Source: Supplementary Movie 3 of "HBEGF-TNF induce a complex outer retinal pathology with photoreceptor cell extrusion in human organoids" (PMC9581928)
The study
The authors grow human retinal organoids from induced pluripotent stem cells of healthy donors, add two signalling factors, HBEGF and TNF, to the medium every day (standard dose 50 ng/ml each, from about day 200 of culture), and test what this does to photoreceptors and Müller glia.

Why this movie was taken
To follow cells of the outer retina in a whole living organoid on day 6 of treatment. Spinning disk microscopy, 20x objective, focal plane giving a cross-section through the retina. Red is SiR-DNA, a live dye for cell nuclei, added shortly before imaging. Title card: Part 1 is DIC plus SiR-DNA; Part 2 is SiR-DNA alone in slow motion. DIC is used to locate the outer limiting membrane and the photoreceptor inner segments; an opening snapshot shows the region filmed. The yellow line marks the apical organoid boundary; the white outline around a nucleus is not explained. Methods give four frames per hour; a clock in minutes is printed. Scale bar length not given. No untreated control is mentioned for this movie.

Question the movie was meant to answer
What do nuclei near the apical boundary do over time, in position and in shape?

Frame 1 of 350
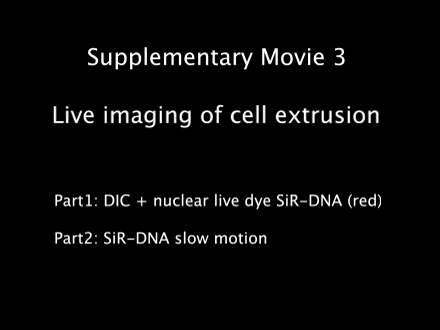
The tissue is the outer retina of a human stem-cell-derived organoid, about 200 days old, when photoreceptors are largely postmitotic and maturing. Rod and cone nuclei are stacked in an outer nuclear layer, and Müller glia span the retina around them. Near the apical surface, Müller glia and photoreceptors join through adherens junctions that form the outer limiting membrane. Photoreceptor inner segments normally project past this belt while their nuclei stay on its basal side, so a nucleus crossing it would signal a breach in tissue architecture.

HBEGF activates EGF-family receptors, and in other retinas it can push Müller glia into a reactive state; TNF is an inflammatory cytokine that can alter junctions, the cytoskeleton and survival. Six days of both may therefore have changed glia, photoreceptors or their shared junctions. SiR-DNA will report nuclear position and shape, but not cell identity, and condensed or fragmented chromatin would suggest death without proving whether it came before or after displacement.

No tissue is visible yet: this frame is a title card, so the state of the retina cannot be judged. "Cell extrusion" is the authors' reading, to be tested by whether nuclei actually pass the apical boundary. Without an untreated control, the movie alone cannot assign such movement to HBEGF and TNF.

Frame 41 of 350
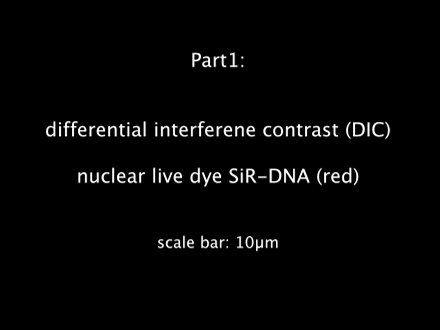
The retina is still out of view, so nothing can yet be said about its photoreceptors or Müller glia; this second card only introduces Part 1. It does give the scale bar as 10 µm. Human photoreceptor nuclei are typically about 5 to 8 µm across, so a nucleus that moves one bar length toward the apical surface has shifted by more than its own diameter, far enough to leave its place in the stack.

Pairing SiR-DNA with DIC matters because the dye shows chromatin but not the cell around it, while DIC can show whether a nucleus has passed the outer limiting membrane. At four images per hour, a displacement lasting hours could be followed, but a squeeze through the junctions lasting a few minutes could fall between images.

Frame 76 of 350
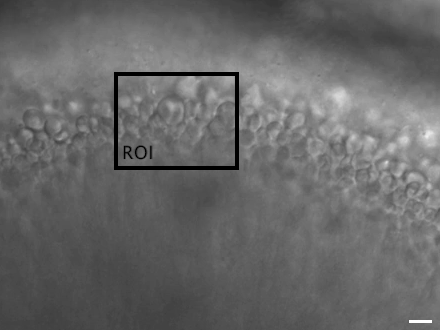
The outer retina comes into view as a curved apical rim, with the organoid interior beneath it and culture medium outside. Rounded profiles crowd a band roughly 20 to 30 µm deep, taking the bar as 10 µm. Most are about 7 to 10 µm across, and one in the region chosen for filming reaches about 12 µm.

Two kinds of structure could make this band. Photoreceptor inner segments normally bulge past the outer limiting membrane and lack nuclei, and cone segments in organoids can be plump. Cell bodies that have rounded up or left the nuclear layer would look similar in DIC but should carry SiR-DNA. The largest profile is wide for an inner segment, so it may be a swollen segment or a rounded cell. The outer limiting membrane is not distinct enough here to place each profile relative to it.

This is a single snapshot on day 6, so it shows where the tissue stands, with no movement yet.

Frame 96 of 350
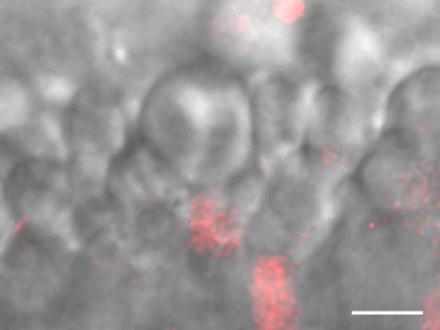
Most of the rounded apical profiles carry little or no SiR-DNA, including the largest one, which favours photoreceptor inner segments, some probably swollen, over displaced cell bodies. Incomplete dye penetration or a nucleus out of focus could also explain the absence. Below them, SiR-DNA marks two nuclei in different states: one is bright and radially elongated, while the other is irregular and sits directly beneath the large profile, where the outer limiting membrane would be expected. Photoreceptor or Müller glial nuclei could both take the elongated form.

Far apically, beyond these profiles, a small, smooth, intensely labelled body about half as long as the bar suggests condensed chromatin from a dying cell. It may have left the retina before filming, but it could also be debris from elsewhere. Beside it lies a wider, faintly stippled profile, possibly another displaced cell that the dye has hardly entered.

This is a switch to the filmed region, so no nucleus has yet been shown to move. The two views' scale bars disagree by about a third for the same structures: lengths read from the bar here would be roughly a quarter shorter by the overview's bar.

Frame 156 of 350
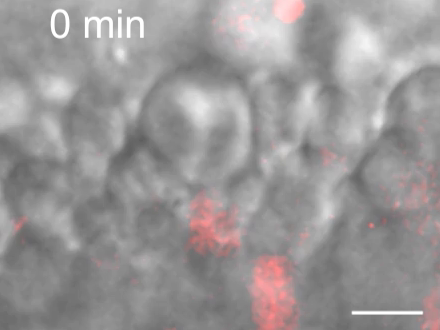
The retina has not changed: the clock reads 0 min and cells and nuclei match the previous view, so this is the baseline for judging displacement. The authors label the large profile a photoreceptor inner segment and the irregular nucleus beneath it a photoreceptor nucleus, with the organoid border running between them. This supports my inner-segment reading. Their alignment suggests one cell, although no membrane or photoreceptor marker proves it.

The nucleus starts on the basal side, within about 1 µm of that border. This position alone is not abnormal, since cone nuclei normally lie in the row just beneath the outer limiting membrane; with such a plump inner segment, this is possibly a cone. Its SiR-DNA is patchy and spread over roughly 7 to 9 µm, unlike the compact, intense body farther out, so its chromatin does not look pyknotic at the start. If it moves apically, the order matters: displacement before condensation would argue against expulsion of an already pyknotic cell.

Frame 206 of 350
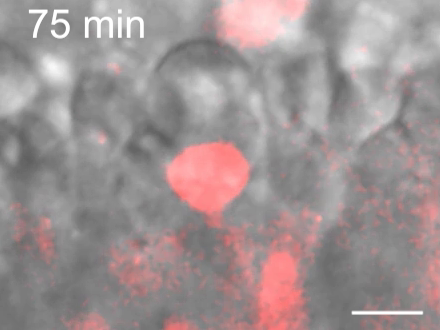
The photoreceptor nucleus is being displaced apically out of its row by squeezing through a narrow passage. By 15 min its apical end forms a compact knob without net advance. From 30 min the nucleus is waisted, its apical part enlarging as its basal part empties, and by 75 min only a short tail trails behind. Measured against the surrounding tissue, which itself drifts apically by 1 to 1.5 µm, its centre has shifted 5 to 6 µm. Just under two thirds of it now lies beyond the starting border, overlapping the base of the inner segment.

From 30 min, the waist stays within about 1.5 µm of one depth, 2 to 4 µm basal to the marked border. This suggests a fixed constriction, possibly the junctional belt of the outer limiting membrane. Actomyosin contraction, pressure from neighbours or dynein, which drives photoreceptor nuclei apically in developing mouse retina [PMC8356022], could supply the force; none is visible.

The nucleus ends rounded and about 12 µm wide, which argues against pyknotic shrinkage before displacement. Its brightening is ambiguous because SiR-DNA also rises elsewhere, probably through continued dye uptake.

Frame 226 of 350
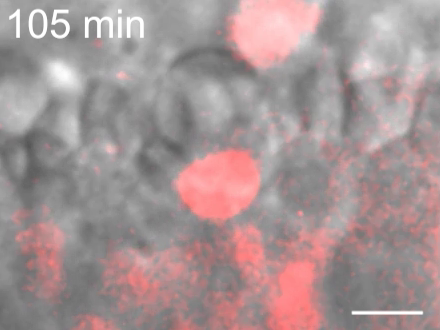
The photoreceptor nucleus has finished squeezing through and now pauses. By 90 min its basal tail has been drawn in, leaving a smooth, blunt end. By 105 min it is still about 12 µm wide and 10 µm deep, close to its 75 min size. Nucleus, inner segment and deeper nuclei all shift together by 1 to 2 µm, so this is tissue drift and the nucleus keeps its place at the inner segment base.

A stall once the tail clears fits a force acting at the constriction, such as junctional squeezing, with elastic recoil of the nuclear lamina probably rounding the nucleus afterwards. A motor that carries the nucleus only as far as the inner segment base would look the same. The nucleus neither breaks up nor shrinks, so death is not evident 30 min after the main displacement, although the saturated SiR-DNA signal would hide finer chromatin changes. The inner segment still caps it apically: the cell has not been shed.

Just basal to it, a narrow SiR-DNA-labelled body becomes more distinct without clearly advancing, probably through dye uptake or a focus change rather than a second nucleus following.

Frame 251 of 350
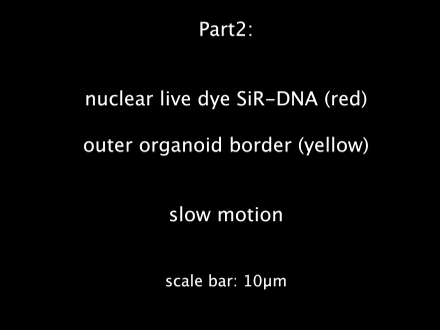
The retina is out of view once the card appears, and it adds no evidence about the photoreceptor after 105 min, when its nucleus had been displaced but its inner segment still capped it. Whether it later leaves, dies or slips back is open.

Part 2 will show SiR-DNA without DIC, which helps in following nuclear squeezing and chromatin but hides the inner segment and outer limiting membrane. The drawn border then becomes the only landmark, and it cannot show whether the junctions opened, stretched or resealed. Slow playback adds no time points, and if this is the same nucleus replayed, it is not a second case.

In the last view before the card, the label far apical to the retina is two bodies side by side. The small compact one persists, so it remains a candidate pyknotic cell. The wider, stippled one beside it, at least 10 µm across and cut off by the field, was barely labelled at 0 min and has since filled with SiR-DNA. It is probably a nucleus already outside the retina that is taking up dye.

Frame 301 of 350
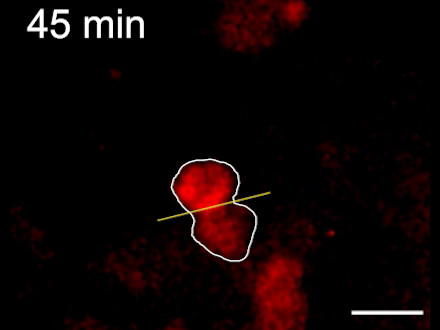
The photoreceptor nucleus is again deforming through a constriction: this is the earlier passage replayed, with the same neighbour beneath it, so it adds detail but no second case. Between 0 and 15 min the nucleus becomes notched but hardly advances relative to that neighbour; it appears to cross because the drawn border now lies about 4 µm deeper. The 0 min border here also sits about 2 µm more apical than the one drawn on DIC. By 45 min the apical tip has advanced about 3.5 µm while its basal end has moved little, stretching the nucleus from about 11 to 15 µm around a 6 µm waist, with half its outlined area on each side.

The waist lies on the redrawn border, which is 2 to 3 µm basal to the DIC one. That fits squeezing by the outer limiting membrane's junctions, unless the waist guided where the line was redrawn.

Chromatin remains continuous between the lobes, which argues against completed division or fragmentation. The apical lobe is clearly brighter than the basal one, so uniform dye uptake cannot explain everything; local chromatin compaction, greater thickness or better focus could.

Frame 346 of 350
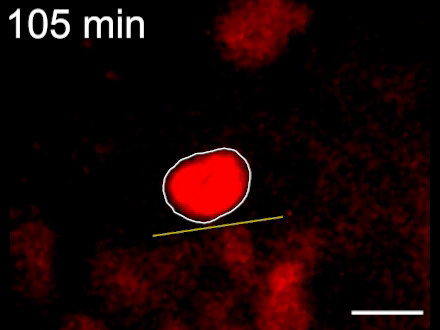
The photoreceptor nucleus finishes its passage as its basal half drains through the constriction. Relative to the neighbour below, its basal end retracts about 6 µm while its apical tip advances only about 2 µm. Most transfer occurs by 60 min, when the waist has narrowed from about 6 to 4 µm and three quarters of the outlined area is apical; the tail is gone by 90 min. The apical lobe instead widens from about 9.5 to 12 µm. The outlined area stays near 100 µm², consistent with an intact, deformable nucleus changing place without marked shrinkage. A narrowing junctional belt could squeeze it out, or simply close around a thinning tail.

Mean SiR-DNA rises by at least two thirds, with saturation, against about one third in that neighbour. The wide body outside the retina doubles, so exposure to dye beyond the junctions may matter as much as compaction; early membrane damage, thickness and focus are other explanations.

At 105 min the nucleus rests just beyond the border as redrawn. Measured against the tissue, only about half to two thirds of it lies past the borders drawn at 0 min. It has been displaced, but neither shedding of the cell nor its death is shown.

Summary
Photoreceptors and Müller glia normally hold the outer retina together through adherens junctions at the outer limiting membrane, which keeps photoreceptor nuclei basal while inner segments project apically. On day 6 of HBEGF and TNF, one nucleus, labelled a photoreceptor by the authors, moves apically into this border. At 0 min it lies just beneath a plump inner segment with little SiR-DNA. It is notched by 15 min, then passes through a narrow waist as a dumbbell. The waist narrows from about 6 µm at 45 min to 4 µm at 60 min as the basal lobe empties into the apical one. Only a short tail remains at 75 min, and it is gone by 90 min. At 105 min the nucleus rests, rounded and about 12 µm wide, at the inner segment base, while the deeper neighbour has barely moved. Constriction by the junctional belt is a plausible driver, but no junction, actomyosin or force is visible. Part 2 replays the same event. Sizes use the close-up's bar; the overview's bar would make them about a quarter smaller.

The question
The movie answers partly. One nucleus moves apically by 5 to 6 µm relative to the tissue within 75 min, changing from irregular to dumbbell-shaped to rounded; frame 206 and the Part 2 frames 301 and 346 show this best. It moves without visible fragmentation or marked shrinkage, so obvious pyknosis did not precede displacement, although saturated SiR-DNA could hide later chromatin changes. Its complete "crossing" depends on a border redrawn progressively deeper: against the borders drawn at 0 min, about half to two thirds of it ends beyond. Shedding of the cell and death are not shown. A companion recording from the same treatment (Supplementary Movie 2) shows a second nucleus pass through a dumbbell stage at 30 to 45 min, so the sequence is not unique. Static stacks (Supplementary Movie 4) show bright nucleus-sized bodies beyond the border in a treated organoid, and in the control mostly unlabelled profiles and a few small specks. That supports an effect of treatment, but this movie alone gives neither frequency nor dependence on HBEGF and TNF.

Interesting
1. The waist stays within about 1.5 µm of one depth in the tissue while chromatin passes through it. The junctional belt may squeeze the nucleus out, or passively resist a push or pull. In developing mouse retina, dynein moves photoreceptor nuclei apically in runs of about an hour without needing myosin II [PMC8356022]. I am fairly sure of the waist, unsure of its cause. Imaging labelled ZO-1 or N-cadherin with myosin, then laser-cutting the belt or inhibiting ROCK or dynein, would separate these.

2. SiR-DNA rises more than fourfold in this nucleus but only about twofold in its deeper neighbour, and its apical lobe leads. A wide body already outside the retina brightens even more strongly, so exposure beyond the junctions may admit more dye without any squeezing. Compaction, membrane damage, thickness and focus could also contribute. The rise is clear, its cause is not. Unsaturated z-stacks with a histone reporter, a cell-impermeant dye and a nuclear-envelope rupture reporter would test this.

3. The inner segment still caps the nucleus in DIC at 105 min, with the nucleus overlapping its base. The nucleus may therefore move within an attached cell before any shedding, possibly reversibly. I am moderately sure, because no membrane is labelled. Sparse membrane labelling, longer imaging and factor washout would show whether the axon detaches or the nucleus returns.

